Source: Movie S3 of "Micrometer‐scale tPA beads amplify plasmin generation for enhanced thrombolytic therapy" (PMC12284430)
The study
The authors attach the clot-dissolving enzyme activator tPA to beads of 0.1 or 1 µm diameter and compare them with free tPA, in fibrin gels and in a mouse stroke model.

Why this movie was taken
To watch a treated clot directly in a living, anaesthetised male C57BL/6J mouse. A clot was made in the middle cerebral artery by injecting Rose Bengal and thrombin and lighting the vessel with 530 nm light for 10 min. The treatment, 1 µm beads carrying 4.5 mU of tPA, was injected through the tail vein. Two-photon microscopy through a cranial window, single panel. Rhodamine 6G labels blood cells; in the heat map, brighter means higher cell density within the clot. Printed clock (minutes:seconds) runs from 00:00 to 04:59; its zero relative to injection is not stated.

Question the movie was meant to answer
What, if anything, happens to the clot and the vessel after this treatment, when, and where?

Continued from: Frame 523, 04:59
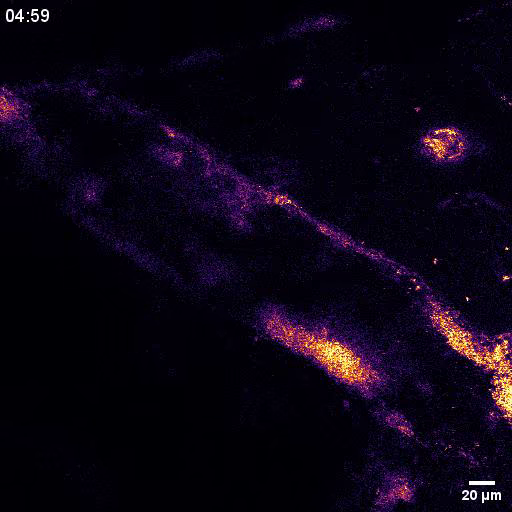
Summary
A thrombus holds platelets, leukocytes and red cells in fibrin and anchors to injured endothelium. tPA makes plasmin, which cuts fibrin; blood pressure and shear then load what remains. At 00:00 labelled cells, probably mostly platelets and leukocytes, filled this artery. The clot was already creeping downstream, its middle at about 0.3 µm per second, faster than either end, and it thinned in patches. Around 01:00 a cavity appeared at its upstream end as the tissue moved in depth. From about 01:08 the rear slid at roughly 3 µm per second; it then deformed, stretched a tether, accelerated to tens of micrometres per second and left the field within one frame interval near 01:30.

The cleared wall then collected cells, visible on both sides at 01:51. By 02:26 masses met across the lumen in this plane, and they became denser until about 02:55. Dimming from 03:01 to 03:10 was partly depth motion, but the bridge came back at only about half its signal. The upstream chain tore near 03:27, forming a plug that partly broke up by 03:57. At 04:59 a lower-wall base and an upstream aggregate remained beside a dim path. The artery therefore cycled between obstruction, expulsion, rethrombosis and shedding.

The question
The movie answers the question partly. The original clot thinned in its interior while sliding from the start, sped up after about 01:08, and cleared this segment near 01:30. The frames from 01:23 to 01:30 show this best; the streaks afterwards suggest flow. Clearing was not lasting: 01:51 to 02:55 shows cells building up again on both walls, and 04:59 shows a partly open lumen. The artery's width stayed roughly constant.

In the study's companion movie of free tPA (350 mU, far more enzyme), dark channels open and shift within the clot, but its bulk stays in place to 04:59. The contrast fits a different outcome with beads, but each movie shows one animal. Neither is an untreated control, and there is no injection time, bead or fibrin signal, or flow measurement, so the cause is not shown. Both files print a 20 µm bar where the captions say 50, so that mismatch does not count against this file, but sizes depend on the bar. The expelled clot's fate and tissue reperfusion are unseen.

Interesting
1. The clot left largely by displacement: slow creep, then a roughly tenfold acceleration, then expulsion, after only partial thinning. Its wall attachments may fail one after another before its bulk dissolves, which could send emboli downstream. I am confident about the displacement, less so about plasmin as its cause. Label fibrin and beads, image downstream branches, and compare free tPA, plain beads and no treatment.

2. Cells returned to particular wall sites, and a lower-wall base and upstream aggregate outlasted looser material; one upper-wall clump slid, then jumped about 50 µm at 04:42 and caught again. In vitro work reviewed elsewhere found that thrombi can keep growing by recruiting platelets despite effective tPA fibrinolysis (PMC9298929). The persistent sites may be exposed matrix or residual fibrin, with tightly packed platelet cores. Recurrence is clear, its basis a guess. Label platelets, fibrin and von Willebrand factor, and add a P2Y12 or GPIb blocker.

3. The small round vessel kept labelled cells throughout, sometimes as a ring, whether the artery was blocked or open. It may be stalled, or its wall or adherent leukocytes may hold dye. Confidence is low, because depth motion changes its pattern. Test with a plasma dye, line scans and leukocyte labelling.

